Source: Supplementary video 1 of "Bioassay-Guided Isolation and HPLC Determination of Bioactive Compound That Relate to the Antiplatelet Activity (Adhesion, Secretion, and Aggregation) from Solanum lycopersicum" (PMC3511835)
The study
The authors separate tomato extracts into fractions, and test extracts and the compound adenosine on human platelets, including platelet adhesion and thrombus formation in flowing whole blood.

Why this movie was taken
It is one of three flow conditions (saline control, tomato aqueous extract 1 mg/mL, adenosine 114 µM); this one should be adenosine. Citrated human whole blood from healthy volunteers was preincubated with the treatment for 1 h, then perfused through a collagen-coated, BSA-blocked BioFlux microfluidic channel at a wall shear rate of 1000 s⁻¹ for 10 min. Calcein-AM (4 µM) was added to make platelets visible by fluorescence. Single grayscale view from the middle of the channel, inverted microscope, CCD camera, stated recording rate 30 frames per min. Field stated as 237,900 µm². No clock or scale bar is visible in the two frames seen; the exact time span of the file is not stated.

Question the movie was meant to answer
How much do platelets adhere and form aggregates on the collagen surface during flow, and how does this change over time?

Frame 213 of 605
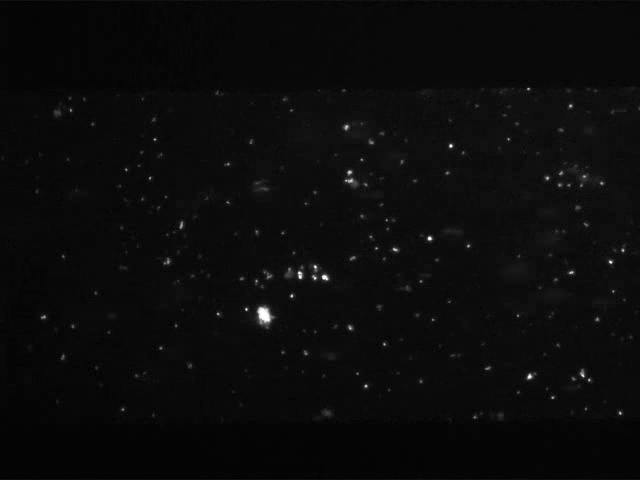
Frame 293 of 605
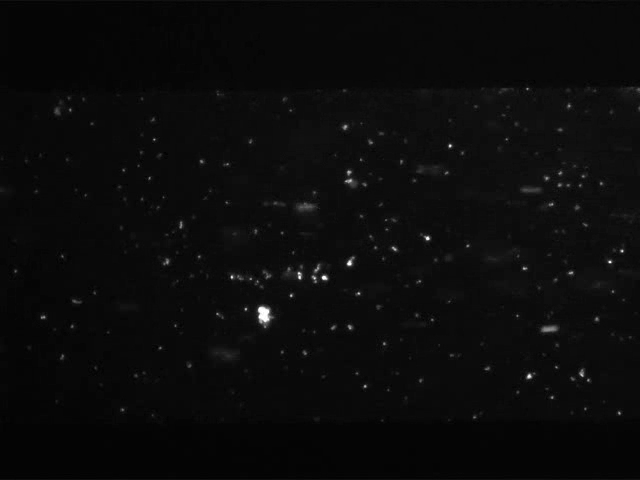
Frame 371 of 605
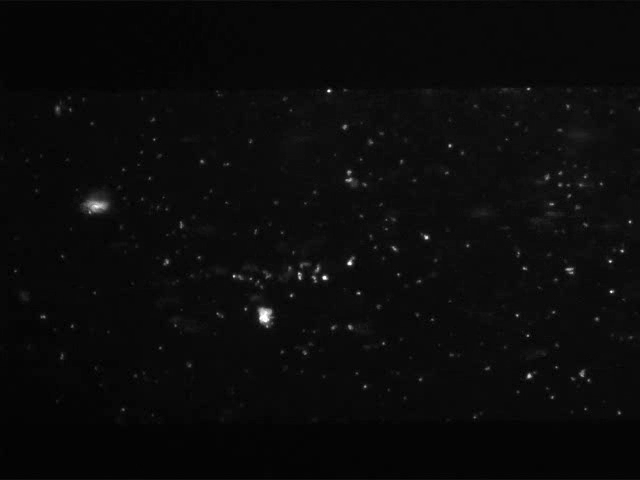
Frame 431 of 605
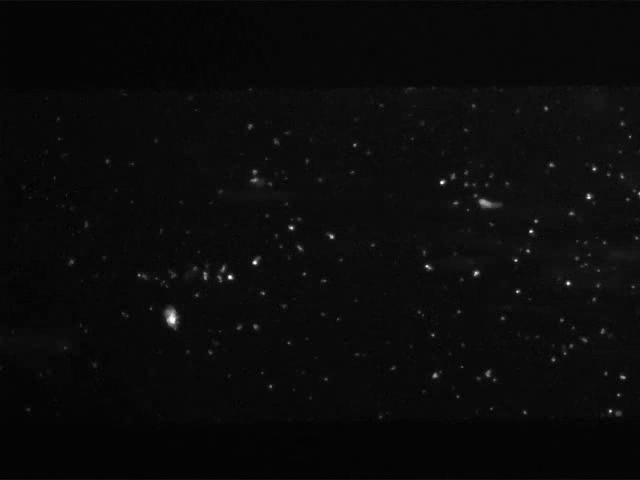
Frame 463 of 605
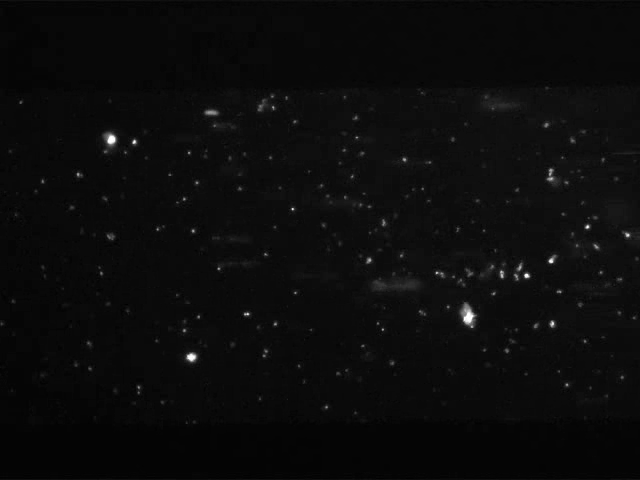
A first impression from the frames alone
The captured mass resolves into dim rounded lobes next to a bright core, extending across the flow rather than downstream. Seen: the mass is compact and very bright from 206 to 429, elongated across the channel at 431-463, and made of rounded lobes beside a brighter core at 498-565. Two main parts remain at 601. Notes record no gain in area. Established: a soft clump is normally drawn out downstream by shear, and platelets on collagen can swell into procoagulant balloons. Inference: transverse, rounded, dimmer lobes fit leukocytes loosening or crawling out of a mixed clump, or ballooned cells losing calcein, better than simple stretching. The change appears close to the flow recovery and the field move, so a focus change could have revealed lobes that were already there.

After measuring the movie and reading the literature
Captured blood-cell clump slowly loosens into rounded bodies
In one movie of adenosine-treated blood, one of four large bodies stuck to collagen slowly rearranged so that two smooth, round bodies, probably white-cell-sized, separated from a bright core, and one of them widened; which cells they are is untested.

Nothing in this file can name the cells: there are no nuclear, leukocyte or platelet labels and no z-stack. The flow direction and local shear could not be fixed either. What follows is one clump in one movie.

A large fluorescent clump sticks to the collagen at frame 199 of the adenosine movie. The first reader saw it turn into dim rounded lobes beside a bright core and worried that refocusing had exposed old lobes. Whole-field refocusing can be set aside: neighbouring platelets do not sharpen, and no blur of the late image recovers the early one. Of four large bodies in the fixed field, only this one opened (image correlation 0.772, against 0.943-0.994). Among all 26 bodies, though, one small body changed more, so change itself is not unique.

The timing needs correcting. A waist is present by 261-301 and a dimmer upper half by 351-429, before any field move, and the long axis was transverse from capture. Bleaching out of saturation exposes part of this. Later, the upper part draws into a sausage joined to the left lobe (aspect ratio 2.5 near 530; valley gone near 535), gathers into a bead by 545-565 with the valley reopened, then becomes a wider disc by 605. After 573 the disc widens from 7.5 to 9.6 px while its edge sharpens and 236 spots keep their width. Its aperture flux rises 4%, although one fit gives a 9% fall. Blurring the earlier lobe improves the match, so partial lifting out of focus is not excluded.

If the channel is 350 um wide, the lobes are about 7-11 um, leukocyte-sized (inference). A lone smooth body of similar size settles elsewhere. Ballooned platelets are less likely, since ballooning needs calcium and this blood is citrated, but the early dimming leaves room for them. Passive loosening is as plausible as active motility.

The paper reports only platelet coverage and total fluorescence; Figure 3c shows this clump as an unresolved dot. No comparable isolated clump was seen in the other two movies.

The nearest opened study shows leukocytes crawling and spreading around collagen thrombi, and states none adhered in plain citrate. If these lobes are leukocytes, the remaining novelty is one event in citrated, adenosine-treated blood. Verdict: a real rearrangement, probably a new case of a known kind, with cause untested.

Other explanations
1. Passive loosening or rolling apart of a clump in flow, no motility: about 35%, compatible with leukocyte identity. For: longer streaks return around 421-450, near a shape change. Against: waist and dimming begin earlier, and the sausage/bead/disc sequence comes later, but neither excludes it.
2. Ballooned platelets: about 12%. For: smooth, round, dimmer bodies on collagen; the upper half dimmed more than neighbours at 299-429, which fits leakage or thinning. Against: published ballooning is calcium-dependent and this blood is citrated; aperture flux is kept during the final widening, though the free-edge fit gives -9%; about 7-11 um is large.
3. Focus. Whole-field refocus: under 5%. The upper lobe alone lifting out of focus in 573-605: about 15% for that last step only; blur improves the fit, but the edge sharpens.
4. Bleaching and loss of saturation: a real contributor at 301-429; cannot make lobes merge, part and move.
5. Weakly stained red cells: about 5%.
6. Codec: rejected; near-duplicate frames exist but the change is progressive.

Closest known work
Nearest: PMC8819951 (opened, passages): granulocytes and T cells crawl or spread among thrombi on collagen in whole blood, mean about 0.12 um/s, many carrying platelets. Same: leukocytes changing place and shape beside platelet clumps on collagen. Differs: labelled cells, 100 s-1, physiological calcium, no adenosine, no captured clump coming apart. Left as new, if the lobes are leukocytes: one event of bodies parting from a captured clump in citrated, adenosine-treated blood.
PMC10443630 (opened, passages): leukocytes adhere to thrombi formed at 1000 s-1 after a brief flow disturbance and crawl at about 90 um/h. Differs: recalcified, no adenosine.
PMC5459805 (opened, passages): calcium-dependent platelet ballooning in aggregates on collagen. Differs: recalcified platelet-rich plasma, no flow.
PMC11552338 (not opened, summary only): neutrophil motion near thrombi in flow chambers.

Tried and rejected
Whole-field refocus: rejected. Stage move as cause: rejected, change continues inside fixed fields. Late onset of the transverse axis: rejected. Uniqueness among all bodies: not supported, one small body changed more. My first control "body3" was placed at a wrong position; corrected in a check it is one of the most stable (0.994). Calcein leakage in the final widening: not favoured, but flux depends on method (+4%, +3%, -9%). Lone lobe defocus: not excluded. Fluxes across field moves are not comparable because illumination differs (neighbours 0.55-0.98). Flow direction: leftward excess at long steps (145 v 28), none at short steps (59 v 59), so probable only; no upstream claim. First registration script failed and was redone.

